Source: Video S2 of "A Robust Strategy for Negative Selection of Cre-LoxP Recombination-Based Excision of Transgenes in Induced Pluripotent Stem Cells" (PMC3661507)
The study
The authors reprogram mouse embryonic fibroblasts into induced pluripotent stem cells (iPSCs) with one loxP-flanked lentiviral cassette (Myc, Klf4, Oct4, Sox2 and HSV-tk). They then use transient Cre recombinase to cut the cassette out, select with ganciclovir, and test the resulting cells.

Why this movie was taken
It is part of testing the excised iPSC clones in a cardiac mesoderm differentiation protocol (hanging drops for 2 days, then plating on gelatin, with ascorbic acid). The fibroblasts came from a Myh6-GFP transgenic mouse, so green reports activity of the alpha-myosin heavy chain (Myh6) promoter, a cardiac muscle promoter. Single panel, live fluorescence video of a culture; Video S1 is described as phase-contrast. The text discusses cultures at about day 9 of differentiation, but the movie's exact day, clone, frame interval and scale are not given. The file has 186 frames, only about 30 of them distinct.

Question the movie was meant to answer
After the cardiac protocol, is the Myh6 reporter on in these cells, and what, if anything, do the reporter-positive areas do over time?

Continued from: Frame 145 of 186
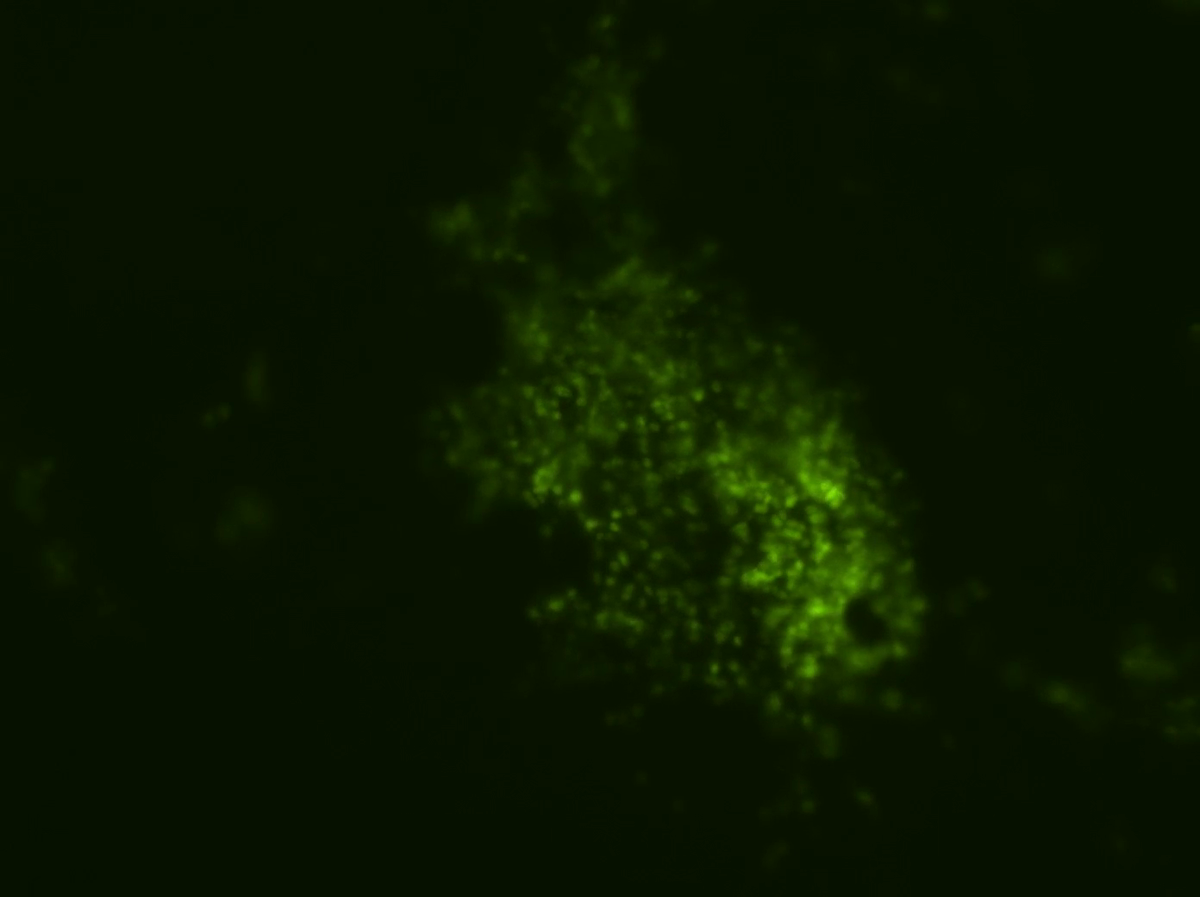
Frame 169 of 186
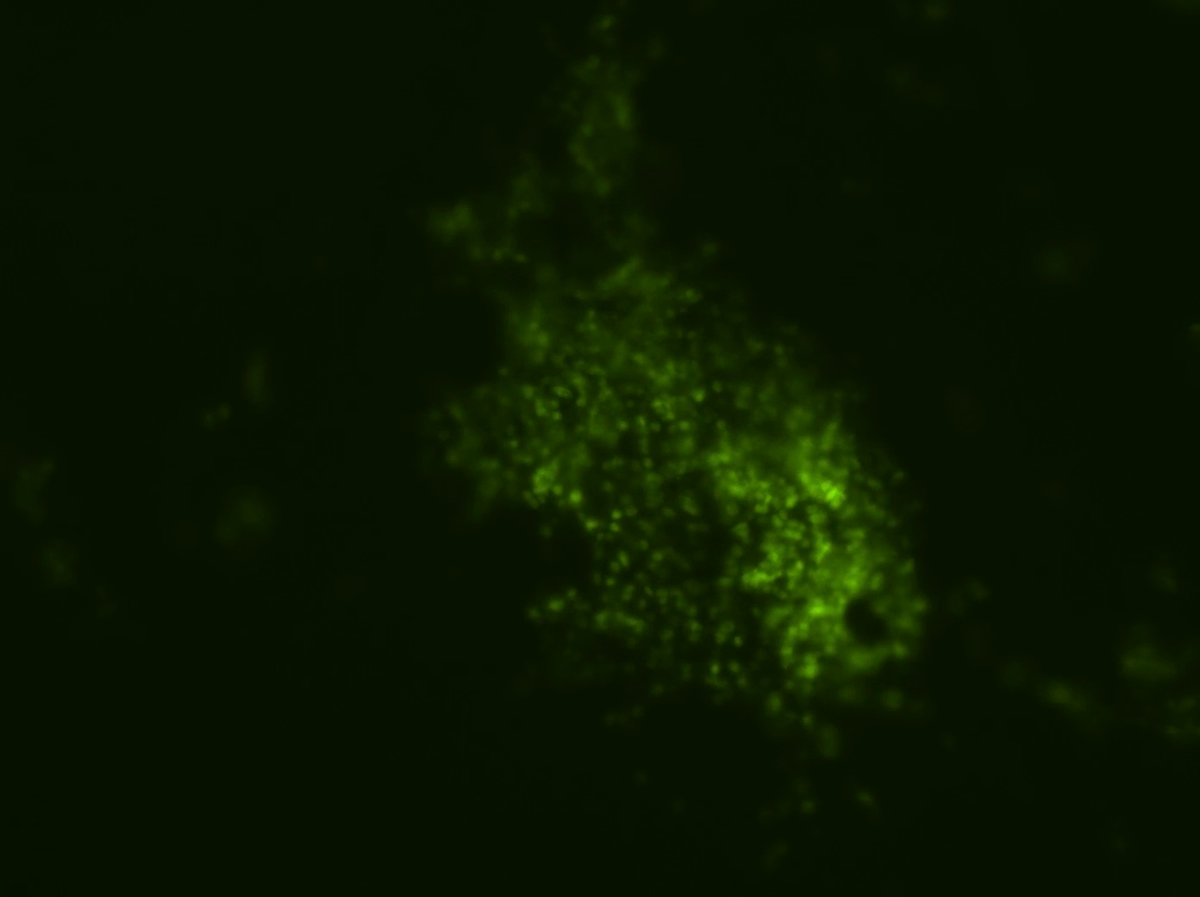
The Myh6-GFP patch stays mechanically at rest, as the last note expected after the fourth relaxation. The bright group above the unlabelled gap, the gap's rim and the speckled cells on the opposite side hold their positions apart from a very faint last creep outward, and no dense-flank cells become drawn out sideways. The patch has therefore returned to the same stable resting length as after every earlier beat.

The smooth-looking cells just above the gap have not sharpened during this long pause, which further favours thick, out-of-focus tissue over incomplete relaxation.

No fifth contraction is visible yet, but it is not late. The first four contractions were on average 38 frames apart, so the next would be expected just after this interval ends, and the images fall only every six frames. Pacemaker-like cells are probably approaching threshold, though GFP cannot show it. The next few frames will test the rhythm.

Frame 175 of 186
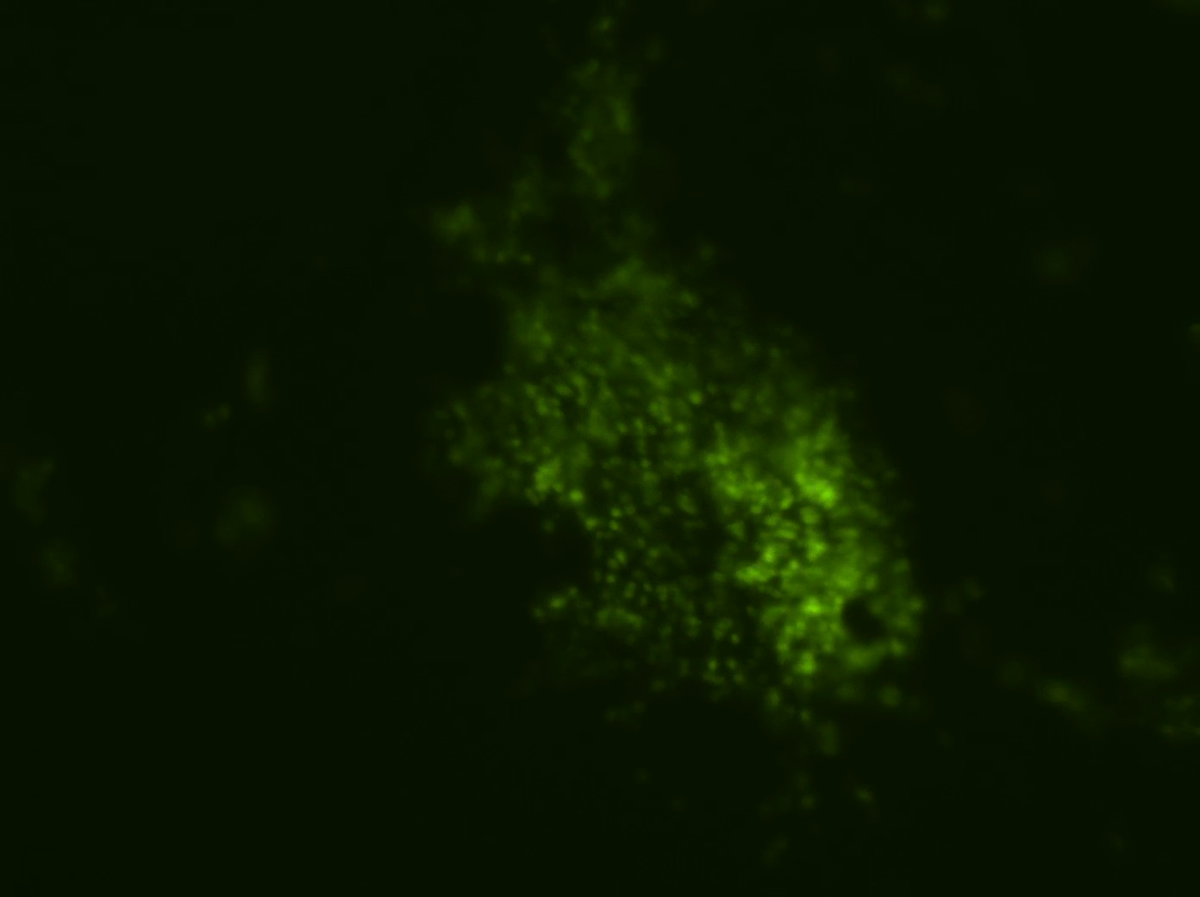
The Myh6-GFP patch contracts a fifth time, again shortening toward its own middle from all sides and losing about 3% of its area. The bright group above the unlabelled gap moves inward and the gap follows by less, the cells along the lower margin and those at the narrow end move toward the middle, and the far speckled edge moves toward the flank. The pattern and size almost exactly repeat the third contraction. Stage drift would not make opposite sides converge.

The speckled region beside the flank again shortens most, so tension is probably made across much of the patch and not only in its brightest part. Unlabelled contractile cells among the labelled ones could contribute; GFP cannot show which cells pull.

The beat comes about 42 frames after the fourth, as the second did after the first, against 36 for the two between. A single steady cycle of 38 to 39 frames accounts for all of this, and it also explains why some images caught the upstroke, some the peak and some the relaxation. A real pacemaker delay is not needed, and one dominant pacemaker-like group is the simplest driver.

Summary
Mouse iPSCs taken through a cardiac protocol have formed a patch of Myh6-GFP-positive cells, which behaves as coupled, beating heart muscle. In other cardiac cultures, pacemaker-like cells fire, gap junctions spread the signal, and calcium triggers sarcomere shortening; GFP here reports only Myh6 promoter activity. Times are in frames because the real interval is unknown.

The patch was already reporter-positive at frame 1, dense along one flank and speckled elsewhere, and it stayed still to frame 13. The whole patch then contracted toward its own middle, as seen at frames 19, 55–61, 97, 133 and 175, losing about 2–3% of its area. It was part-way relaxed at 25 and 139, and at or near rest at 31–49, 67–91, 103–127 and 145–169, each time in nearly the same layout. The last distinct image, at 175, shows the fifth contraction, so its recovery is not seen. Returning repeatedly to one layout fits elastic, anchored tissue better than migration. The GFP pattern did not change and its brightness fell by only about 1%, as expected for a stable protein over a short recording.

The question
The movie answers the question mostly, but not completely. The Myh6 reporter is on in one large patch from the first frame, while most of the surrounding culture is dark. The reporter-positive patch contracts rhythmically without visible stimulation: five shortenings, the first four followed by return. Opposite sides converge in every contraction and separate in every relaxation, while spots far from the patch stay still, which rules out stage drift and focus change as the main cause. The companion phase-contrast movie of beating areas also shows recurring brief movements, so beating is not peculiar to this field. The movie cannot give the beat rate in time, show calcium or electrical activity, identify the clone, or show what transgene excision contributed, since there is no unexcised comparison.

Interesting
The strongest shortening, about 4% of area, is in the speckled region beside the dense flank; the brightest cells around the gap shorten least and are largely carried inward. Passive cells pulled by the flank should be stretched, so the speckled region probably contracts itself, perhaps with help from unlabelled cells. I am fairly sure of the pattern, less of which cells pull. Calcium imaging with sarcomere staining, or cutting the region from the flank, would test this.

The narrow end of the patch farthest from the gap contracts late: it does not shorten at the onset (frame 55), shortens strongly by 61, and is still short at 25 and 139 when the flank has nearly recovered. This could be slow conduction or slower local relaxation. In sheets of human iPSC cardiomyocytes, excitation spread in one direction although contraction began at several sites [PMC7511828], so the mechanical order need not be the electrical one. Fast voltage imaging with calcium imaging would separate the two.

The visible contractions are spaced 42, 36, 36 and 42 frames apart, but one steady cycle of 38–39 frames places every image in a smooth sequence of upstroke, peak, relaxation and rest. This suggests one dominant pacemaker-like group. I am confident of the regular repeat over these five beats, though sparse sampling could hide faster beats, and not of its source. Blocking HCN channels or gap junctions would test pacing and coupling.

